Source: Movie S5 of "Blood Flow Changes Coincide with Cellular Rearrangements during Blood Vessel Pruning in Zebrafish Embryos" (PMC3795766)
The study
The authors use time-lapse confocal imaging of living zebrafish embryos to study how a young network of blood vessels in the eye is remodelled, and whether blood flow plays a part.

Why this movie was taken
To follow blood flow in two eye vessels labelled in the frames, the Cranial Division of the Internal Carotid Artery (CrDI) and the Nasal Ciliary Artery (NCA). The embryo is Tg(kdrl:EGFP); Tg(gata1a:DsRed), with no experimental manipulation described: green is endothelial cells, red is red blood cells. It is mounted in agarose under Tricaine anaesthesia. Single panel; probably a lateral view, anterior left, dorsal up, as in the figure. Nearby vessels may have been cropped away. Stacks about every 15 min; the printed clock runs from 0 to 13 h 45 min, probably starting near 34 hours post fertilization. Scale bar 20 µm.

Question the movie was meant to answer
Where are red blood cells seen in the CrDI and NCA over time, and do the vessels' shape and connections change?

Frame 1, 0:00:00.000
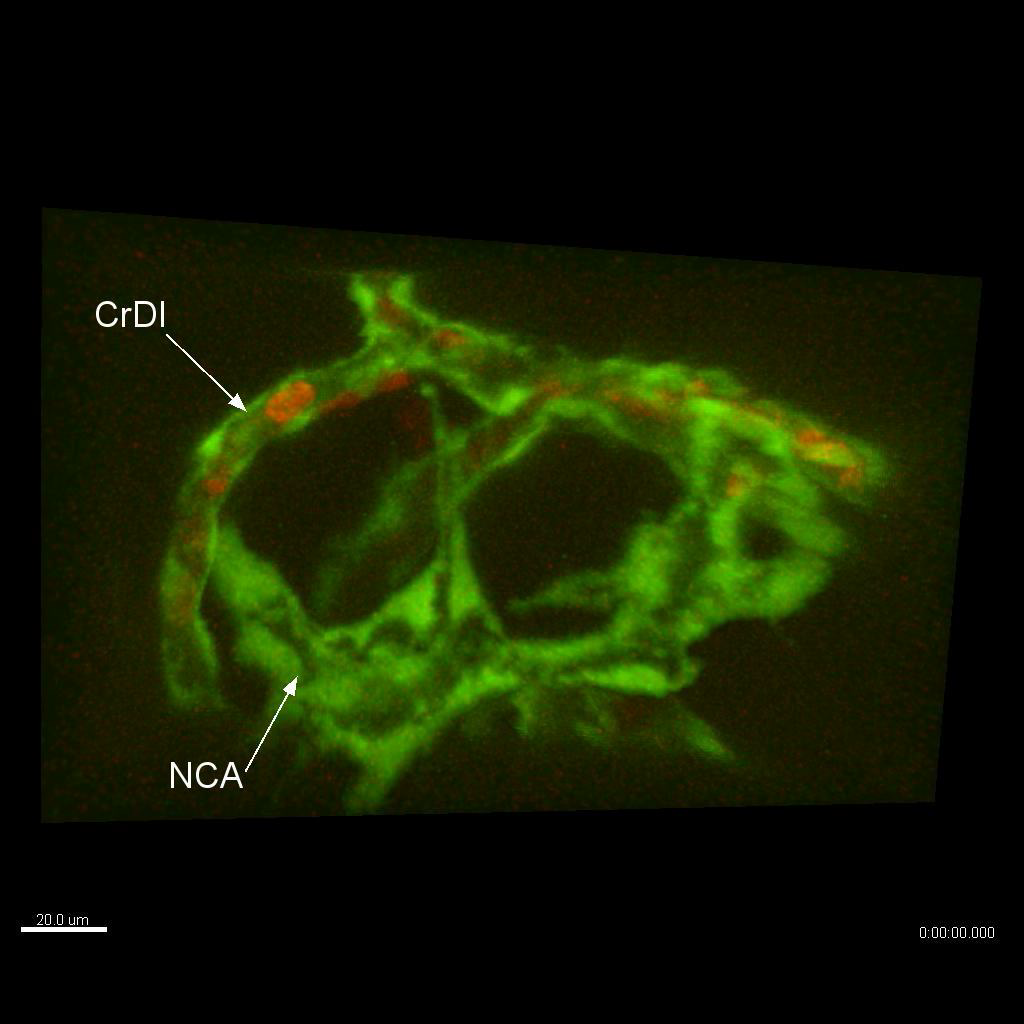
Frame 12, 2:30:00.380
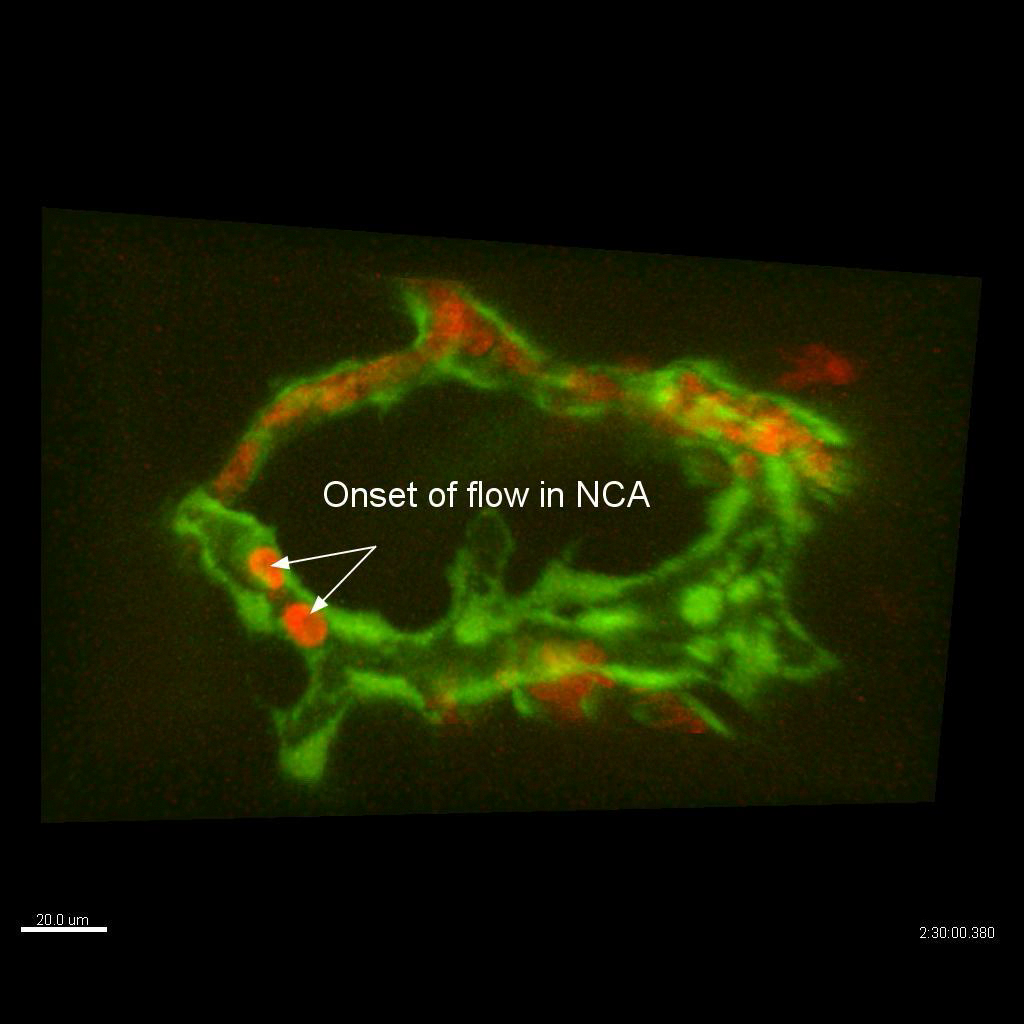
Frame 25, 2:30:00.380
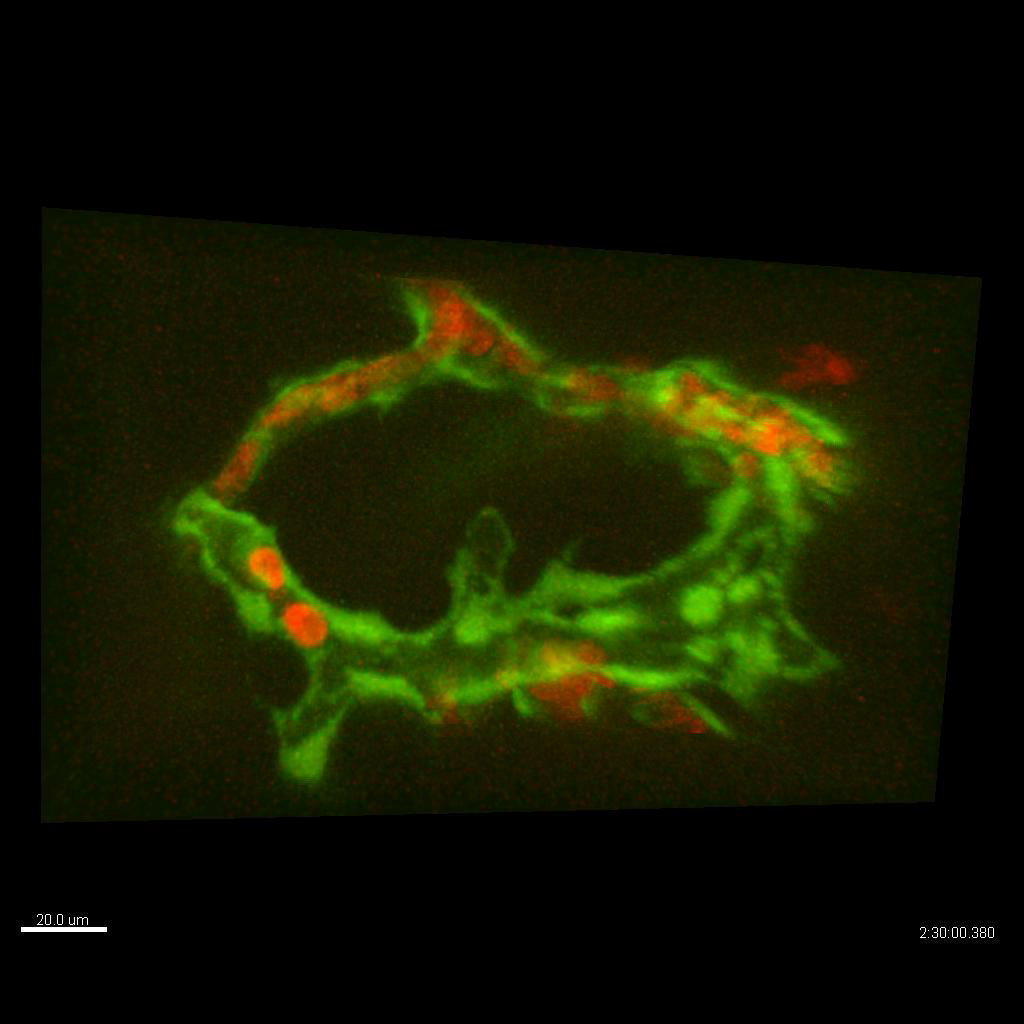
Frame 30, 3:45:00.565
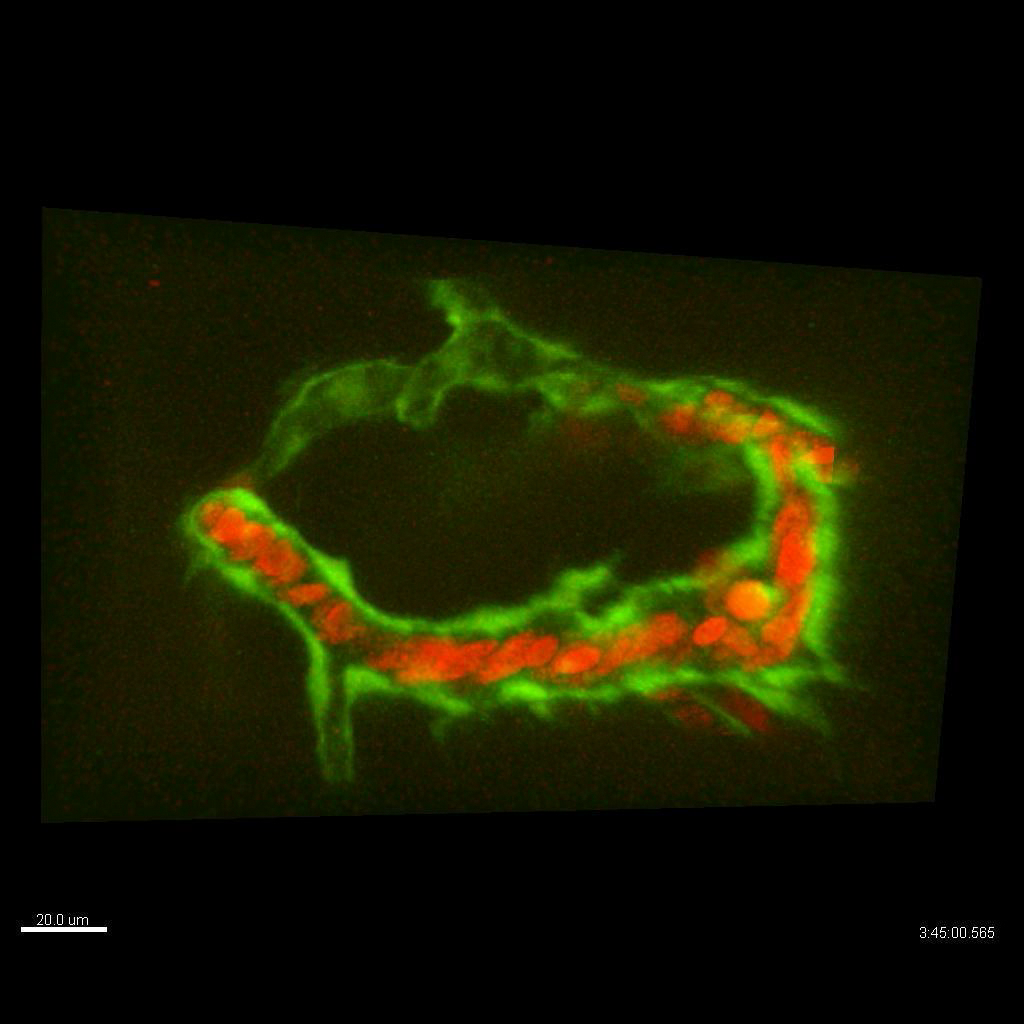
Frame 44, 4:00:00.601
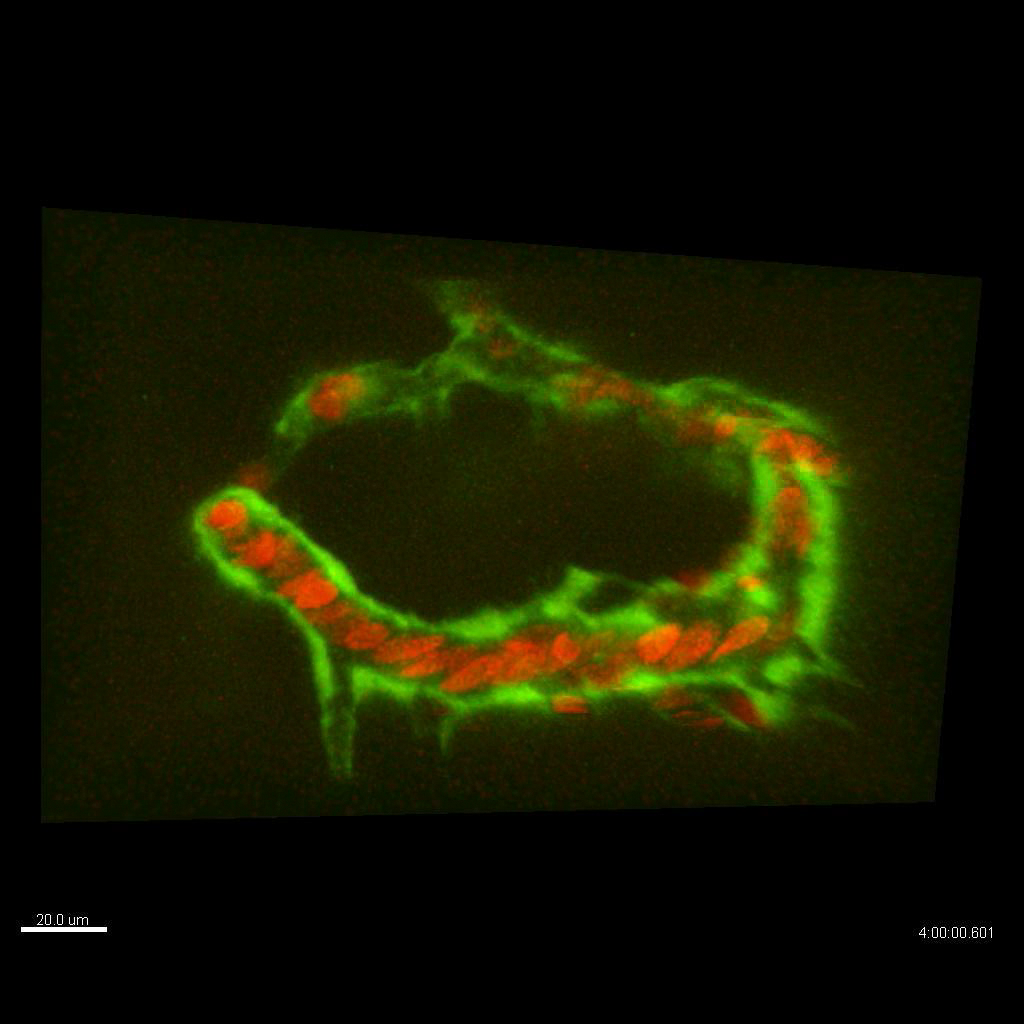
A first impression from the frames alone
Rounded endothelial-marker bodies sit in the opening lumen, then a round body positive for both markers appears in nearly the same place. Seen: as the posterior plexus hollows out, bright, compact EGFP bodies stand apart from the walls at 1:45-2:30. By 2:30 one is nearly spherical, with a chain of small beads beside it. A rounded EGFP body is still there at 3:30. At 3:45 a larger spherical body with mixed EGFP and DsRed signal lies within a few micrometres, and at 4:00 only a small remnant is left. The notes call these an island and a red cell, and do not link them. Inference: possibilities are a pillar seen end-on, an endothelial cell rounding up to divide or die, a phagocyte that has taken up both labels, or, most speculatively, an endothelial cell leaving the wall as a blood-like cell. The spherical shape differs from the elongated red cells nearby. Simple overlap of a red cell and the island is a serious alternative.

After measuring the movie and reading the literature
Round blood cell overlapping a vessel tissue post
In one zebrafish eye vessel, a round cell that seemed to carry both labels is most simply explained as an ordinary red blood cell overlapping a small island of vessel-wall tissue, although the single-section test that would prove this cannot be run on the published movie.

The decisive test, single optical sections at 3:45, cannot be run on this projected movie. What follows is the best reading of one event in one embryo.

The forming nasal ciliary artery begins as a plexus, small channels separated by endothelial partitions. In the first two hours the partitions at the posterior corner shrink into compact EGFP bodies surrounded by lumen. By 2:15-2:30 the larger is about 9 µm across and nearly round, with a smaller neighbour and a beaded strand to the wall. These parts of the observation are right. Once flow begins, red cells lie on both sides of the island. At 3:15 there is one elongated mass and at 3:30 one body; whether the two islands joined or one collapsed is inference.

At 3:45 a round red disc about 9 µm wide appears and looks orange. It is not evenly filled with both labels. Red is flat, but green rises from 103 in the lower-left quadrant to 164 in the upper-right, peaking at the edge and spilling beyond it. That peak lies where an island stands alone fifteen minutes later. The island at 4:00 is no mere remnant: 651 px, then 873 and 1038. An island was found in 32 of 33 time points from 1:15 to 9:15.

One control supports overlap. In frame 48 a second red cell, just as round, touches the island and is yellow only at the overlap. Saturation is unlikely as the sole cause: in the printed survey, 0 of 19 other objects clipped as much showed a similar green excess.

Several results go against this reading. The disc has a green excess even away from the peak, and the strongest green-on-red slope of 50 objects. Haze in other frames matches it downward and lower-left, but poorly to the left. From 3:30 to 3:45 the island shifts about 11 µm and loses about 60% of its area, just when the disc appears, so its identity across that gap is inferred. Residual EGFP in this cell, or a rounding endothelial cell, is therefore unlikely but not excluded. Movie S4 shows the corner open and without an island, so the island does not repeat in the only usable movie.

The source paper appears to print this time point in Fig. 4A at 39 hpf without marking it. The nearest known work, pillars in the zebrafish caudal vein plexus, already describes formation by lumen expansion, persistence, merging and rupture. Only the site would be new. Cause, mechanism and any role of flow are untested.

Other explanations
1. Circulating cell with residual kdrl:EGFP, or a blood progenitor, about 8%. For: diffuse green excess over the disc, imperfectly matched by haze on the left. Against: strong off-centre gradient; only one frame.
2. Phagocyte with both labels, about 3%. For: round, bright. Against: smooth, uniform red without inclusions, not seen at 4:00.
3. Endothelial cell leaving the wall as a blood-like cell, about 2%. For: the island shifts and loses area just as the disc appears. Against: strong DsRed would have to appear within 15 min; endothelial tissue remains at the site.
4. The green body alone is a rounding, dividing or dying cell, about 15%. For: compact, bright, beads nearby, sudden area loss at 3:30-3:45. Against: no division into two or fragmentation seen; an island is found from 1:15 to 9:15. Needs a nuclear marker.
5. Bleed-through or saturation, about 2% as sole cause. Red is clipped (53% of the disc core). In the printed part of the survey, 0 of 19 other objects clipped as much or more had a comparable green excess (largest 11 counts against 36). One less-clipped object (frame 59, 669,662) did reach 39, and three others reached 25-28; I did not check whether those lie over walls.
6. Compression or splice artefact, below 2%.

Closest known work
Nearest: PMC10706262 (opened, passages), transluminal pillars in zebrafish caudal vein plexus, fli1a:EGFP with gata1:DsRed. Same: pillars arise from endothelial assemblies by lumen expansion; some persist, others merge or rupture. Differs: venous plexus. Left as new: only the site, a forming eye artery, in one embryo.
PMC8669669 (opened, passages): coalescent angiogenesis in chick CAM, channels fusing with loss of tissue pillars; other species and scale.
PMC5405983 (opened, passages): NCA formation in zebrafish; no NCA pillars in the passages read.
PMC4406013 (opened, passages): superficial eye vessels; no pillars in the passages returned.
PMC6026200 (listing only): caudal vein pillars and intussusception.

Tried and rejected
Single evenly double-positive cell: disfavoured by quadrant green, red-green correlation and continued presence of an island. Bleed-through: 0 of 19 equally clipped objects in the printed survey showed it. Unusual round shape: matched by 1 other cell, frame 48. Loss of the island at 4:00: not so. Haze comparison: came out mixed, matching downward and lower-left, weaker to the left. Search for circulating kdrl/gata1 double-positive cells found nothing relevant. Not possible: single sections, nuclear or macrophage markers.

